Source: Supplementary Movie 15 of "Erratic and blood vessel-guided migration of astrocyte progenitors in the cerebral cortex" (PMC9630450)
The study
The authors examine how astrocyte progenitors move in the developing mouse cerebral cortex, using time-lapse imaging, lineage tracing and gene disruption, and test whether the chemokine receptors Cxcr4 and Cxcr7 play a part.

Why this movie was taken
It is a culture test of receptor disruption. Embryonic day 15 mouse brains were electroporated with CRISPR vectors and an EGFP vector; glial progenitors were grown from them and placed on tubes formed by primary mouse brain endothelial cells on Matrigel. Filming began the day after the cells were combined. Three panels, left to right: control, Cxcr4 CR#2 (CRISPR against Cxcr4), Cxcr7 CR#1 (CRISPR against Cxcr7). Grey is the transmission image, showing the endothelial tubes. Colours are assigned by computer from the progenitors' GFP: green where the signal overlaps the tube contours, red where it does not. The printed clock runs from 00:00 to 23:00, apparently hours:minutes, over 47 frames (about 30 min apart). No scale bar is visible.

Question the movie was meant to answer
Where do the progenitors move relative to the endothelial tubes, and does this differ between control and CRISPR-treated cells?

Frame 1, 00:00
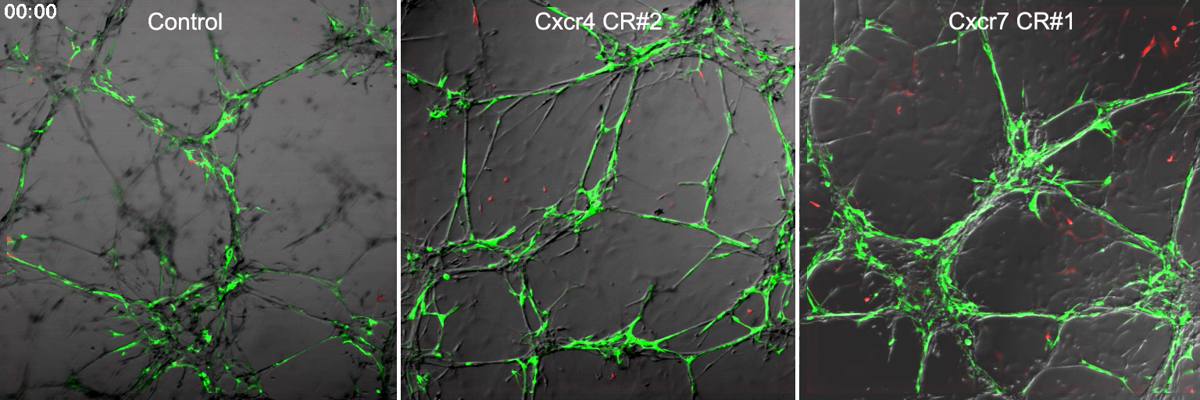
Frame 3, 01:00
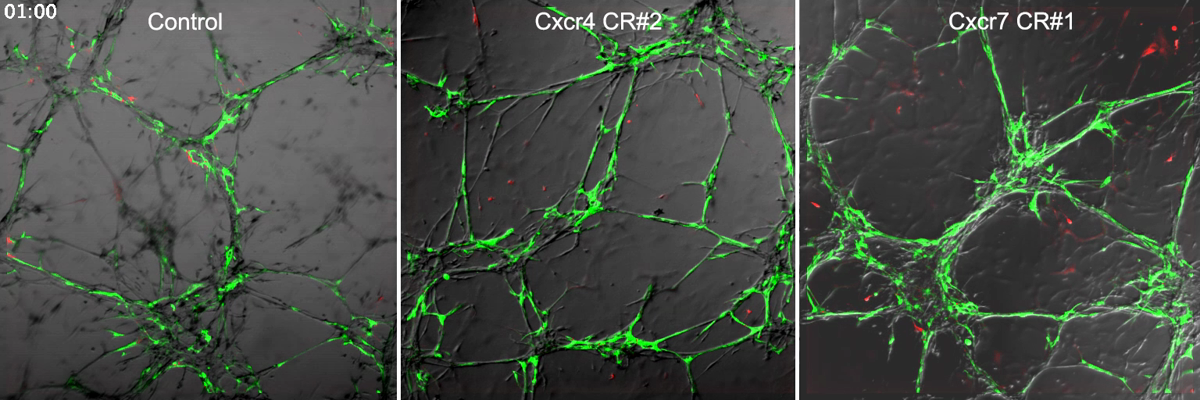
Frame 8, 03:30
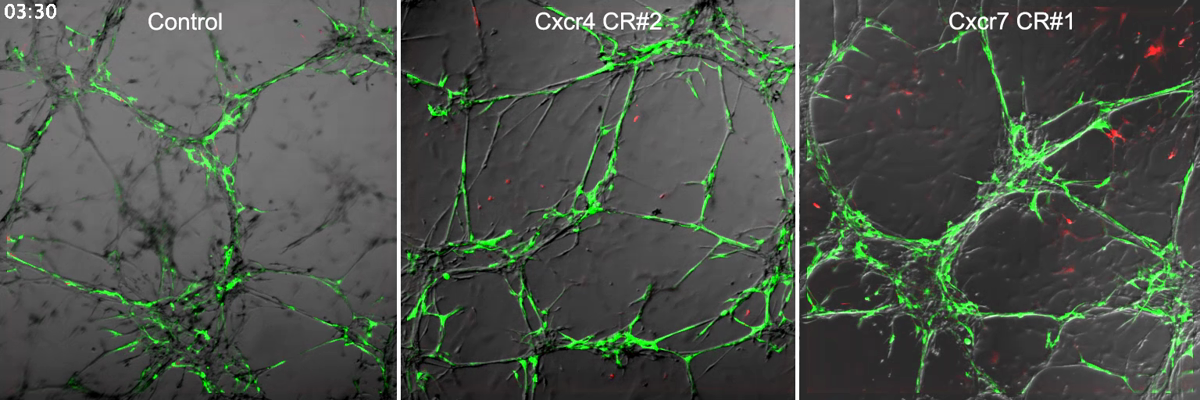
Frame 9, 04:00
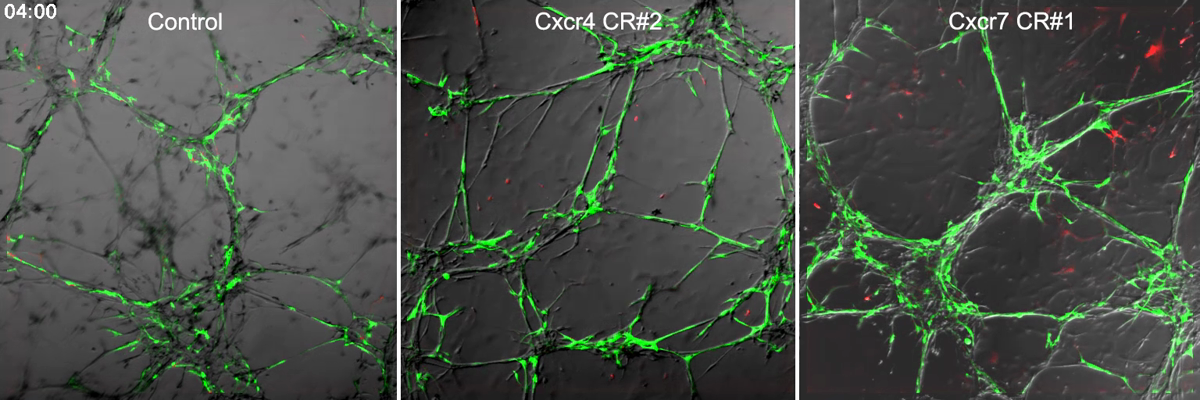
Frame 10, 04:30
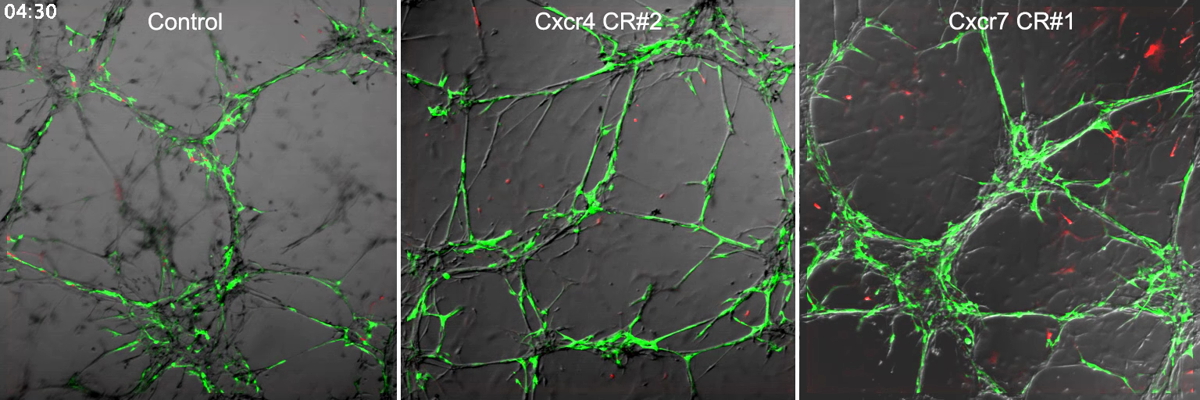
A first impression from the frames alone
Off-tube progenitors favour textured gaps, and threads lie at the smooth-textured border. Seen: most bright off-tube cells sit where the transmission image looks textured, while the smooth dark area bounded by the node, cord and threads stays nearly empty apart from small faint spots late. The vertical threads run along the border. Inference: textured zones may carry unlabelled flat cells or remodelled matrix that progenitors can grip. The Cxcr7 culture could then have more off-tube cells because its gaps offer more substrate, whatever the receptor does.

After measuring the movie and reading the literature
Off-tube glia lean weakly towards textured gaps
In one culture field, about two thirds of glial patches outside the vessel-like tubes lie on the rougher-looking half of the ground, but one crowded gap breaks the pattern, the whole-field test is not significant, and what the rough ground is remains unknown.

Two tests that the idea needs cannot be run: nothing in this film identifies what the textured ground is, and there is one field per genotype. The whole-field test that can be run does not reach significance.

The question is whether glial progenitors outside endothelial tubes favour rough-looking gaps, and whether that could explain the many off-tube cells in the Cxcr7 field.

The named contrast is there. The smooth hole beside the node stays nearly empty (0.37% coloured late), while the textured area to its right fills from 0.78% to 7.09%. Two threads run along the border, one on the edge of the hole and one slightly beyond. Yet the hole is small: about one patch is expected, and 30% of equal windows in the gaps are as empty.

Across the field there is a weak lean. At the end 46 of 68 off-tube patches lie on the more textured half. Outside the upper right gap it is 40 of 53; inside that gap only 6 of 15. All three textured gaps are above 3%, and five of six smooth gaps are at or below about 1%; the exception is the upper right gap, the fullest at 10.8% (exact p=0.083). That gap is mixed, with streaks on the left and a dark corner flattened by the display. When texture is shifted against cells to respect clustering, p is 0.24 or 0.06-0.10 with a better texture measure; red pixels alone give 0.65. Leaving out the upper right gap gives p=0.003, but I chose that afterwards, and leaving out other regions gives 0.08-0.31. Planted preferences show the test finds a fourfold bias in 9 of 12 runs but a twofold one in only 4 of 12; the observed bias is 1.84-fold. So a strong preference is unlikely and a modest one is open. The control and Cxcr4 panels do not repeat it clearly.

The cause is untested. Unlabelled cells are plausible, since the Methods mention no sorting or purity step and comparable endothelial cultures retain some glia. Dim labelled cells could also make texture: a stricter mask weakens the result.

The step to genotype fails on present evidence. At similar texture, off-tube signal is 4.62% in the Cxcr7 field, 0.41% in control and 0.88% in the Cxcr4 field, though optics differ. The paper compares 28, 17 and 32 fields but does not sort off-tube cells by substrate; its Figs 6 and 7, Methods and the supplements I searched do not address it. Known work shows that related glial progenitors depend on substrate.

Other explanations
1. Textured ground carries unlabelled flat cells or altered matrix that progenitors grip (reader's reading). FOR: two adjacent smooth/textured pairs; texture was present in frames 1-4 outside coloured pixels; newly occupied pixels outside UR rank 0.708, p=0.007. Methods mention no sorting of progenitors and no purity step for endothelial cells, so unlabelled cells are plausible. AGAINST: UR, whole-field test, one field; no marker. About 20%.
2. Texture partly made by dim GFP cells or processes. FOR: with a stricter colour mask (threshold 6, wider margin) the UR-excluded result weakens, newly occupied p=0.053, whole field p=0.19. About 10%, and a contributor to the others.
3. Display: dark shading, compression and 8-bit levels flatten dim ground (bottom left texture 0.00). This can hide texture in UR, so it could mask a real association as well as create a false one. Smooth hole (grey 51) is only slightly darker than the area to its right (59). About 10%.
4. Substrate instead of receptor explains the Cxcr7 excess: at matched relative texture .03-.06 late occupancy is control 0.41%, Cxcr4 0.88%, Cxcr7 4.62%; below .03 it is 0, 0.16, 0.62%. Against it, but panels differ in optics and there is 1 field each. Under 5% as the whole cause.

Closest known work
Nearest: PMC9630450 (opened; source): same assay and field, off/on-tube ratio; not sorted by gap substrate. Left as new: only a weak texture lean in 1 field.
PMC6934537 (opened): oligodendrocyte precursors attach to and migrate on laminins found at vessels, attachment through integrin beta1. Same: glial progenitor movement depends on substrate. Differs: coated wells and Transwells, other cell type.
PMC6919623 (opened): mouse brain endothelial cultures over 90% pure, contaminants mostly microglia and astrocytes. Same: unlabelled cells expected. Differs: no tube co-culture.
PMC9600603 (opened): endothelial networks on Matrigel or with stromal cells. Differs: no glia.
PMC10902920 (abstract only): tenascin-C domains and neural progenitor migration.

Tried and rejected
Raw texture ranking: rejected, a fixed speck inflates UR. Naive tile p-values: rejected, clustered data. My first verdict (no real association): withdrawn after the planted control showed that a 2x preference is found in only 4 of 12 runs and after the gap and patch counts. UR-excluded p values: kept but post hoc. Temporal decorrelation as proof of living unlabelled cells: rejected, the smooth hole decorrelates too (0.73 to 0.02). Red alone as off-tube: insufficient, since the large upper right cell flips colour between frames. Drift: none. Tests needed but impossible here: marker and matrix staining, replicate fields, raw images.

